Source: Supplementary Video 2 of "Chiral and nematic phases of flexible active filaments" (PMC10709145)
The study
The authors combine purified bacterial proteins on artificial membranes with computer simulations to ask how properties of single filaments relate to large-scale patterns. FtsZ, a bacterial tubulin homologue, forms filaments that treadmill (grow at one end, shrink at the other). There are no cells here: filaments are held on a flat supported lipid bilayer by the membrane anchor FtsA, with ATP and GTP present.

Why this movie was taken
Conventional TIRF microscopy could not resolve how filaments are arranged within the patterns, so faster, higher-resolution STED imaging was used. Four fields are shown side by side, all wild-type FtsZ labelled with Atto633 (greyscale; brighter means more FtsZ). The movie label gives 1.25 µM FtsZ and 0.2 µM FtsA; one frame every 4-6 s, depending on the field. Each panel has its own clock (min:s), starting at 00:00; in the last frame the clocks differ, from about 4 to 7 min. The right panel's scale bar is 5 µm; the other bars are hard to read. Green strips at panel edges are not a labelled channel.

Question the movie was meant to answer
How are the membrane-bound FtsZ filaments arranged, and does their arrangement change over time?

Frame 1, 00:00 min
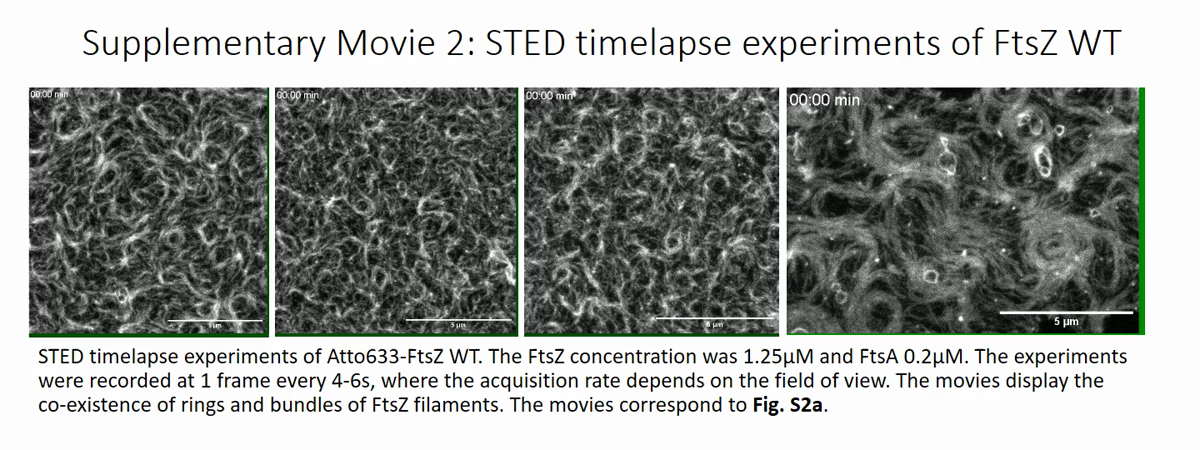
FtsZ has already polymerised and covers the bilayer with curved filaments gathered into loose bundles, arcs and rings. FtsZ binds GTP and assembles into polar protofilaments, and FtsA, itself bound to the membrane and ATP, tethers them there. From other work, GTP hydrolysis drives treadmilling: subunits join one end and leave the other, so a filament's outline advances while each subunit stays roughly in place. Treadmilling filaments that meet can align, deflect or stall, and their intrinsic curvature favours turning paths. The experiment asks how these local properties set large-scale order; a single frame shows arrangement, not motion.

In the three left fields, thin, bent bundles cross in many directions with small rings among them, so order is only local. In the right field, FtsZ forms broad bands of roughly parallel strands that wrap into swirls about 2–3 µm across, some around FtsZ-poor centres. Each strand is probably several filaments, since STED cannot separate neighbouring protofilaments. This field is probably locally denser: in the same study's TIRF movie, bands and swirls like these appear at 2 µM FtsZ, and rings with short bundles at 1.25 µM. Clocks starting at zero do not give assembly age. Its sharp, bright loops, about 0.5–1.3 µm across and including a touching pair at lower left, could be tightly closed bundles or FtsZ coating membrane protrusions or attached vesicles. One sharp-edged patch of about 0.5 µm² carries almost no FtsZ, unlike the crossed-over gaps elsewhere.

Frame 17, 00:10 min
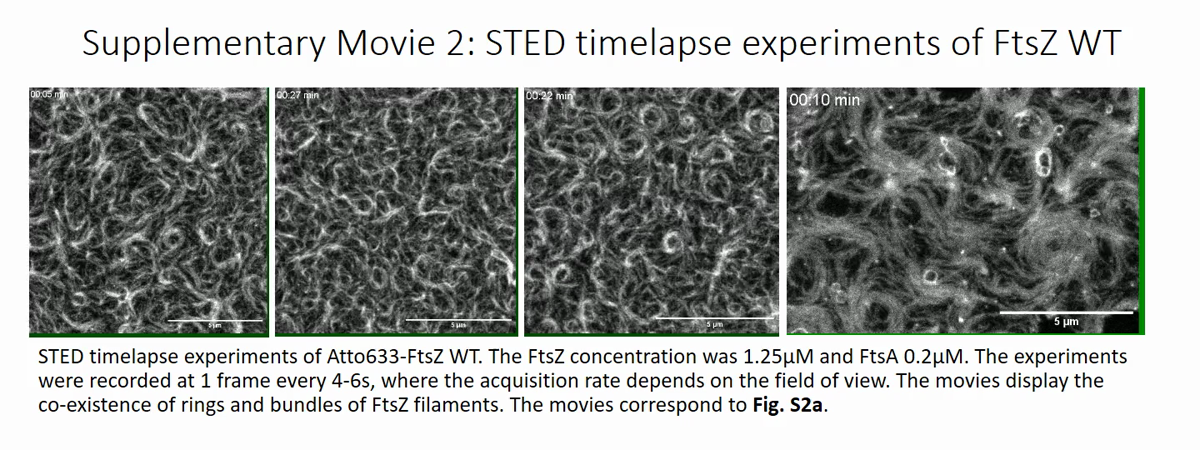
FtsZ filaments are remodelling within seconds while the larger pattern persists. In the right field, after 10 s, the finest strands keep only about half of their earlier likeness, yet the swirls, bands and FtsZ-poor gaps remain near the same places. The large swirl has lost its distinct inner ring, and FtsZ has concentrated into a bright focus where several bands meet. This fits treadmilling: at the roughly 15–50 nm/s reported elsewhere (PMC11473364), filament ends would advance up to half a micrometre, enough to redraw strands but not to erase micrometre-scale swirls. Subunit turnover itself is not resolved here.

In the left fields, change scales with the time elapsed. After 5 s, most bundles of the first field are still recognisable, with shifted ends; after 27 and 22 s, those of the second and third have largely changed course. Small rings outlast this turnover in the first and third fields, probably because curved filaments keep treadmilling around a closed path.

The sharp, irregular loops in the right field hold their shape and place, which makes FtsZ-coated membrane structures likelier than dynamic bundles, though stable bundles remain possible.

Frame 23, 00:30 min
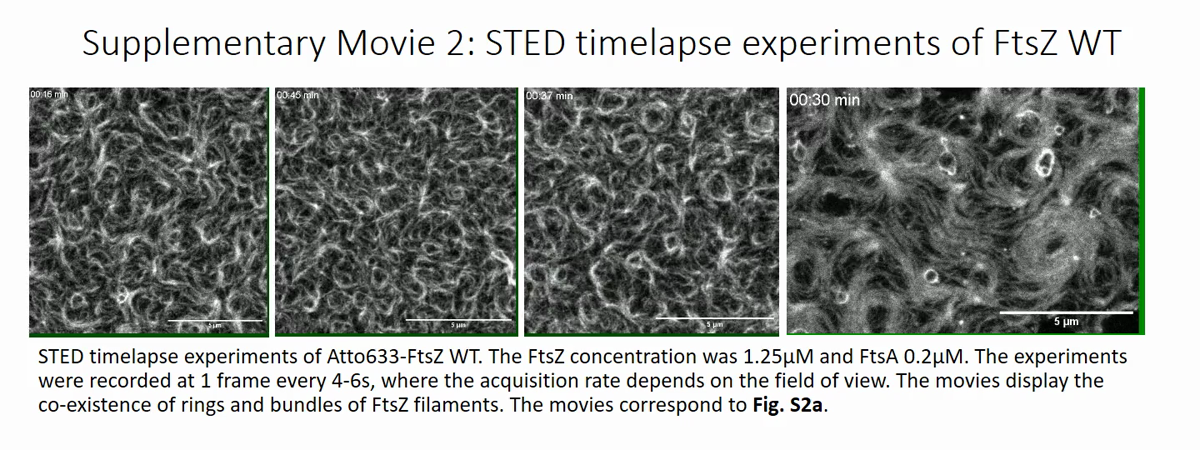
FtsZ in the right field is now organised into a more clearly closed vortex. Over 20 s the large swirl changes from a loosely filled spiral with an indistinct middle into a broad annulus of concentric strands around an FtsZ-poor core. The core was already clear at 20 s and persists at 30 s, so the earlier loss of its inner ring was a passing rearrangement rather than the start of its breakup. Probably, curved filaments treadmilling the same way round align with their neighbours, while paths too tight for their curvature leave the core sparse. Direction of travel cannot be read at 10 s intervals.

Between swirls, bands redraw their courses, but the bright focus where they converge persists. It creeps about 0.4 µm in these 20 s while the sharp loops stay still, so the junction outlasts individual strands without being pinned to the membrane.

The three left fields again reshuffle their bundles without gaining broad bands. The third field's small ring remains in place, now smaller and more angular. The sharp loops stay put while some outlines flex, compatible with deformable FtsZ-coated membrane, though bundles are not excluded.

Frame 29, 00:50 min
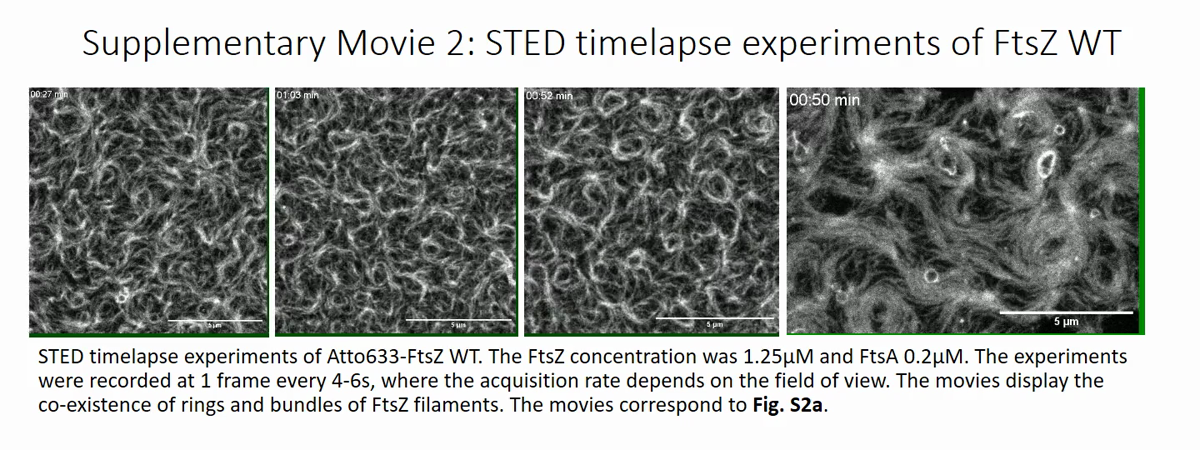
FtsZ keeps its large vortex in the right field while the filaments forming it are rearranged. The sparse core first appears split by a strand at 40 s, then fills partly by 50 s, leaving a smaller, fainter gap. Filaments can therefore enter the centre, so any curvature limit on the core is soft. Strands along the vortex's flank now run into a long band sweeping in from the neighbouring area, suggesting that vortices and bands are interchangeable states of one filament population, probably exchanging treadmilling filaments at their borders. The bright junctions persist but each drifts a further 0.3–0.4 µm in 20 s, as expected if they are made of continually renewed filaments. A small ring below the bands is gone by 40 s: small loops can be lost while the larger pattern lasts.

One sharp, irregular loop loses part of its outline as FtsZ strands curve around it. It is less stable than earlier notes implied, although the small round loop barely changes.

In the left fields, over 11, 18 and 15 s, FtsZ again reroutes its bundles, with rings and open bundles still coexisting and no broad bands.

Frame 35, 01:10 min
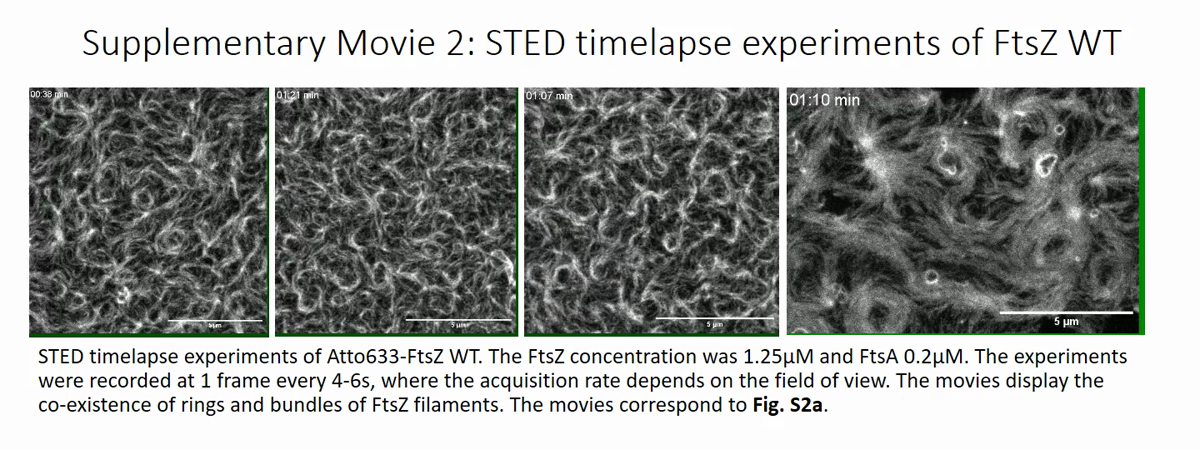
FtsZ reopens the core of its large vortex in the right field, so the partial filling at 50 s was a fluctuation. By 60 s, concentric strands again surround a clear FtsZ-poor centre, with a smaller vortex beside it. By 70 s, the core remains but the vortex's outer strands merge more smoothly into the long band, supporting exchange of filaments at that border. Near the top, a swirl opens and FtsZ then gathers into a thick arc around a darker centre, probably as curved filaments align along a shared path. Strands also fan out from the bright upper-left focus, though whether filaments arrive or leave cannot be read here.

The irregular loop is again well outlined, so its apparent loss was temporary; the largest loop becomes more angular, consistent with deformable membrane.

In the left fields, FtsZ still redraws its network: the first shows clearer small rings, whereas several in the third give way to open arcs.

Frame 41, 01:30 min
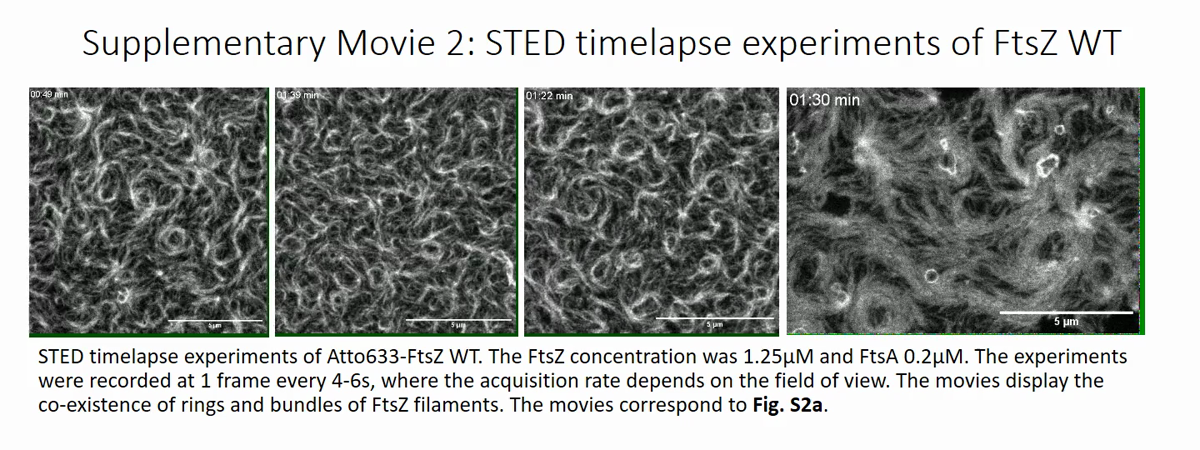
FtsZ keeps its swirls in the right field but joins the bands between them into a broader, more continuous stream. Over 20 s, strands fill much of the dark gap below the band, probably as treadmilling filaments enter sparse membrane and align with their neighbours. The vortex beside the right-hand bright junction first opens a wider core inside clear concentric strands, then becomes irregular as strands cross the core and FtsZ accumulates at the junction, which creeps another 0.4 µm. Near the top, the thick arc narrows into a longer, tapered bundle reaching toward the largest loop, while curved strands partly fill the space it enclosed.

The pair of small loops beside the lower-left vortex, faint since the start, brightens along one side as FtsZ gathers against it. This fits a fixed membrane structure whose FtsZ coat, or the filaments pressed to it, varies. The largest loop becomes more kinked.

In the left fields, after 11, 18 and 15 s, FtsZ reroutes again. Rings become clearer in the first and return in the third, so their earlier opening there was not a lasting trend.

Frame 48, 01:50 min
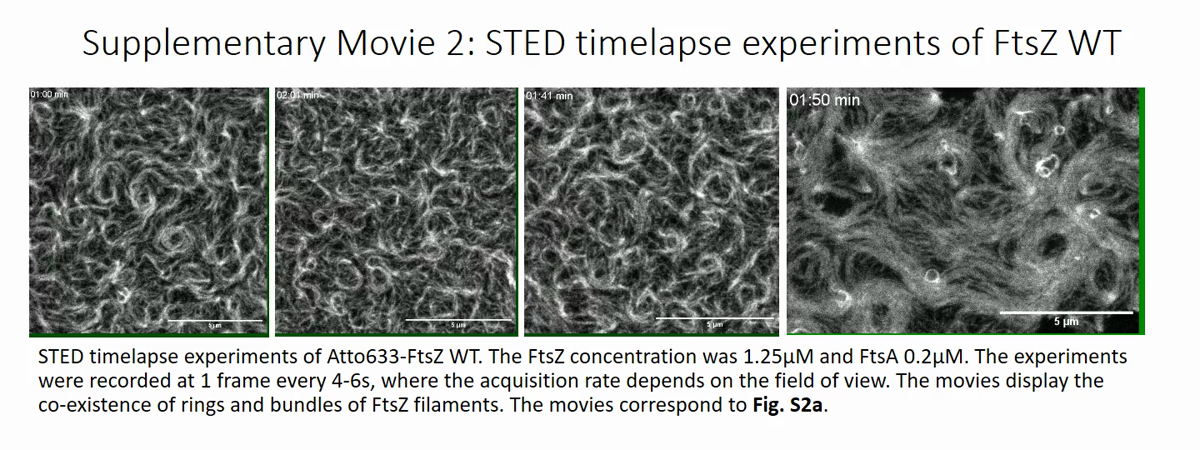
FtsZ keeps some closed paths while losing others nearby, so ring stability varies within one field. In the third field, over 19 s, a large set of concentric strands first encloses a tight ring, then loosens into partial arcs beneath a straighter bundle. Rings above and to its right persist with altered outlines, while a smaller one opens, recloses and then trails a tail. Rings therefore behave as leaky tracks: filaments probably leave when they meet a crossing bundle, and closure recovers if enough follow the curve. In the first field, a ring that has held the same place since 0:00 gains concentric strands over 11 s.

In the right field, FtsZ clears the right-hand vortex's core again, showing its crossing strands were temporary. The adjacent junction dims, so it is less durable than the vortex; the small sharp spot left beside it is a loop that has sat there since the start. Between the upper-left focus and this junction, strands curl into a loose swirl around a sparse core by 1:40. The sharp-edged FtsZ-free patch keeps its size, and the paired loops at the lower-left vortex stay bright on one side.

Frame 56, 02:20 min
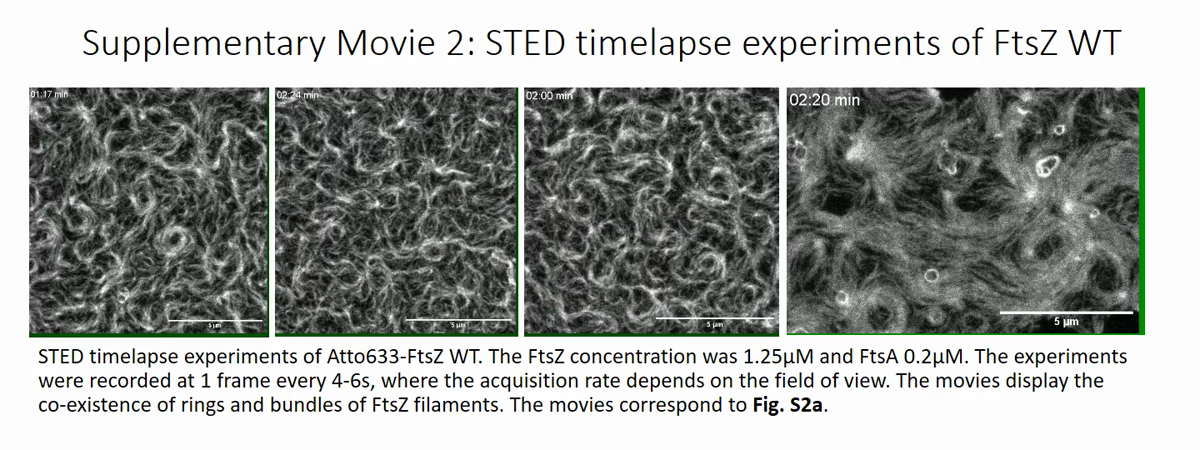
FtsZ builds new small vortices in sparse parts of the right field while losing others, so swirls can arise locally as well as persist. Below the broad stream, where loose strands bordered FtsZ-poor membrane, compact rings appear by 2:10 and remain at 2:20. Probably, curved filaments treadmill into open space and close on themselves where few neighbours deflect them. Between the upper-left focus and the right-hand junction, by contrast, strands curl around a core by 2:10, then open into a dark gap within 10 s. The concentric swirl at lower left is combed into roughly parallel strands.

The upper-left focus broadens into a bright patch with strands still fanning out, and the right-hand junction brightens again, so its dimming was temporary. A second bright focus now stands about 1.5 µm from it. Strands re-enter the neighbouring vortex's core. The paired loops at the lower-left vortex vary only in how strongly each lobe is outlined.

In the first field, one ring keeps its concentric strands for 17 s as surrounding bundles reroute.

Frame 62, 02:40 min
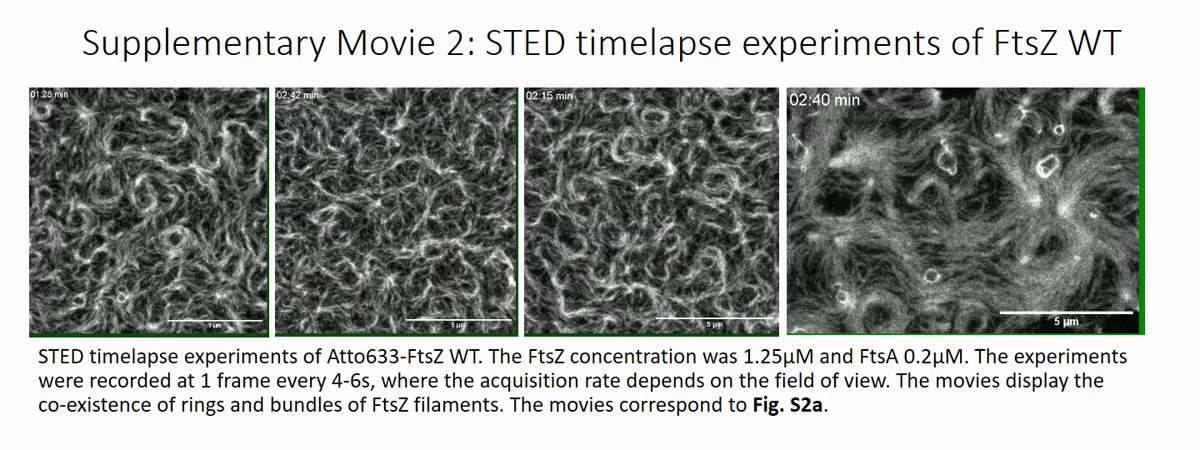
FtsZ draws its loose strands into more aligned arrangements in the right field while its bright foci move. The upper-left focus changes over 20 s from a rounded patch into a wedge with a pointed tip and strands splaying from its broad end. Filaments probably crowd together at the tip and diverge away from it, but their polarity cannot be read. The FtsZ-poor patch below it stays open. The two foci at the right-hand junction approach each other, their spacing falling from about 1.5 to 1.15 µm, probably because filaments renewed on their facing sides draw both along the strands between them.

Between the upper-left focus and the right-hand junction, a short stub bends into an arch by 2:30, then thickens and widens. Fine crossing strands enter the neighbouring gap by 2:40, suggesting that filaments invade sparse membrane before aligning there. Below the broad stream, dark slits fill with nearly parallel strands. Both large vortices keep their cores, but the compact rings beside the lower one become arcs or less distinct, so newly formed rings can be short-lived.

In the first field, over 11 s, the persistent ring keeps its core but loses some concentric strands; over 15 s, the third gains a clearer ring near its top.

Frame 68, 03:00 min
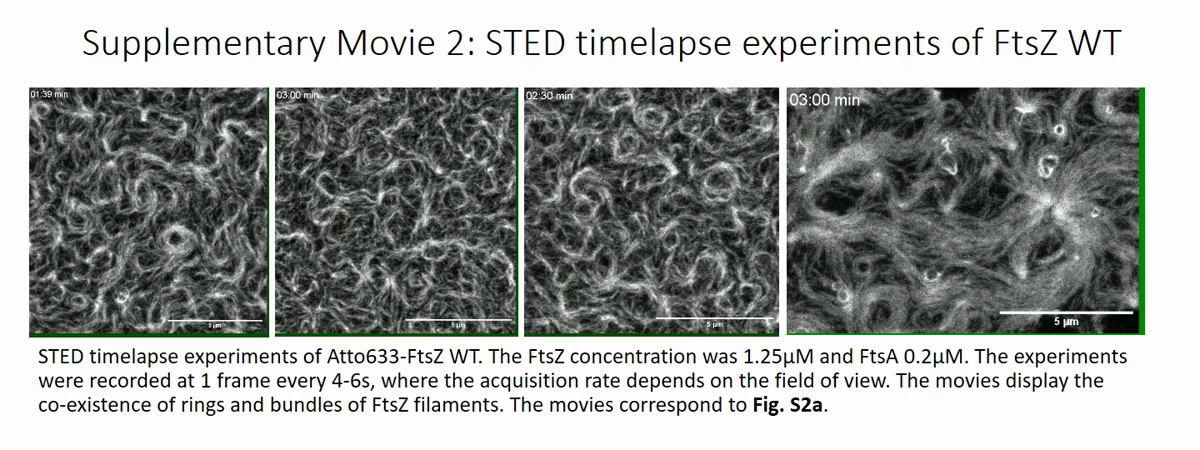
FtsZ shifts one focus into a stream and merges two others in the right field, so foci and bands appear interconvertible. The upper-left wedge stretches along the FtsZ-poor patch by 2:50, then forms a long, curved band over it by 3:00, probably as filaments align along its edge. At the right-hand junction, by contrast, the two neighbouring foci close from about 1.15 to 0.65 µm and share one star-like array of radiating strands. Each moves at only about 10–20 nm/s, slow enough for the shift to come from treadmilling filaments adding on one side. The array resembles an aster, though filament polarity is unseen.

Between these regions, the arch kinks by 2:50 and breaks into tapered bundles pointing toward the broad stream. A compact ring appears below the stream by 3:00, while the right-hand vortex keeps a narrower core crossed by a short rod.

Several sharp loops lose part of their outline. Bundles opening, or coated membrane leaving the focal plane, could explain this.

In the first field, the persistent ring survives another 11 s; in the third, a ring that has come and gone at one place sharpens within 15 s.

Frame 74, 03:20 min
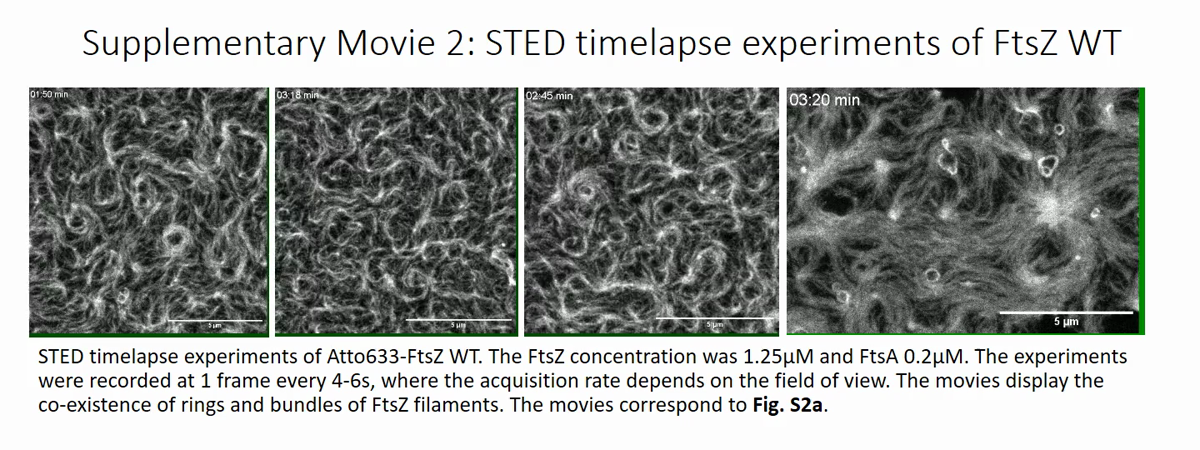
FtsZ consolidates its star-like focus in the right field while converting nearby loose bundles into aligned stream and vortex strands. The merging foci first spread into an elongated patch by 3:10, then become a single compact, bright patch with strands radiating around it by 3:20. Filaments probably accumulate where several paths converge, but their polarity remains unresolved. Below it, the vortex loses the short rod in its core, and its tapered flank bundle gives way to a brighter rim around a rounder, still sparse core.

Oblique bundles beneath the broad stream merge into nearly parallel strands by 3:10, while the compact ring there fades. At the stream's upper edge, two tapered bundles gain bright tips. At upper left, the long band loosens over the FtsZ-free patch, which keeps its size, and a smaller star-like focus sharpens beside it.

The sharp loops regain their outlines, so their partial loss at 3:00 was temporary.

In the first field, the persistent ring survives another 11 s; in the third, over 15 s, one ring opens while an arc becomes a concentric swirl.

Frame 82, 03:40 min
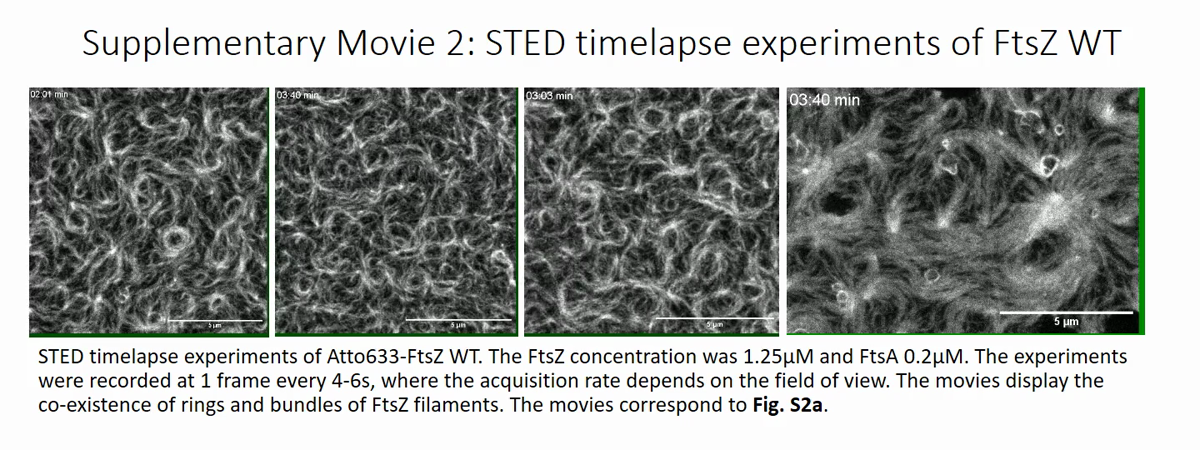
FtsZ turns the star-like focus in the right field into a band feeding along the vortex rim, so this radial arrangement was also temporary. The focus keeps its radiating strands at 3:30, while the vortex below opens a rounder, clearer core. By 3:40, FtsZ is drawn out into a bright wedge along the rim, and the core is flattened and partly refilled. Probably, filaments crowded at the focus align with those already circling; a shift in where filaments accumulate could look similar.

Above the broad stream, the two tapered bundles keep their bright tips for 20 s and a fainter convergence appears beside them, while the small star-like focus at upper left stretches, then fades. A loose band becomes a smooth arc ending at the largest sharp loop, perhaps because filaments align along a shared curve. The irregular loop beside the arc dims again.

In the first field, the persistent ring lasts another 11 s; in the third, over 18 s, the swirl around a ring at left breaks into splayed bundles while rings near the top persist.

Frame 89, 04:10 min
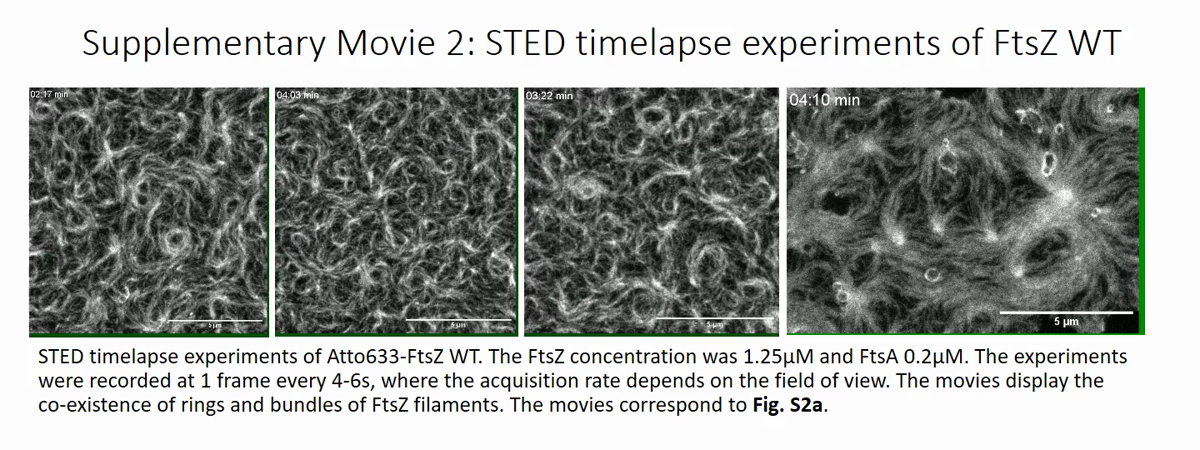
FtsZ holds several tapered bundles in register along the top of the broad stream in the right field, so convergent tips can outlast the strands feeding them. The faint third convergence sharpens by 3:50, and all three tips persist to 4:10 while their tails bend and splay. All three advance tip-first toward the stream: the leftmost by about half a micrometre in 30 s, the others by 0.3–0.4 µm. These 10–20 nm/s are at or below the slow end of reported treadmilling (15–50 nm/s, PMC11473364). Probably, filaments run into the crossing stream and stall or turn there; in a model of treadmilling FtsZ, blocked filaments stop growing while their rear keeps shrinking (PMC11473364). Another bright tip sharpens on the vortex's flank.

The right-hand focus is star-like again by 4:10, so its earlier conversion into a band was reversible; the neighbouring vortex reopens its core. The small upper-left star re-forms by 3:50, then becomes diffuse by 4:10.

In the first field, the persistent ring lasts another 16 s. In the third, over 19 s, splayed bundles at left tighten into a compact swirl and concentric strands form around a ring at lower right, so ring loss there was again local and reversible.

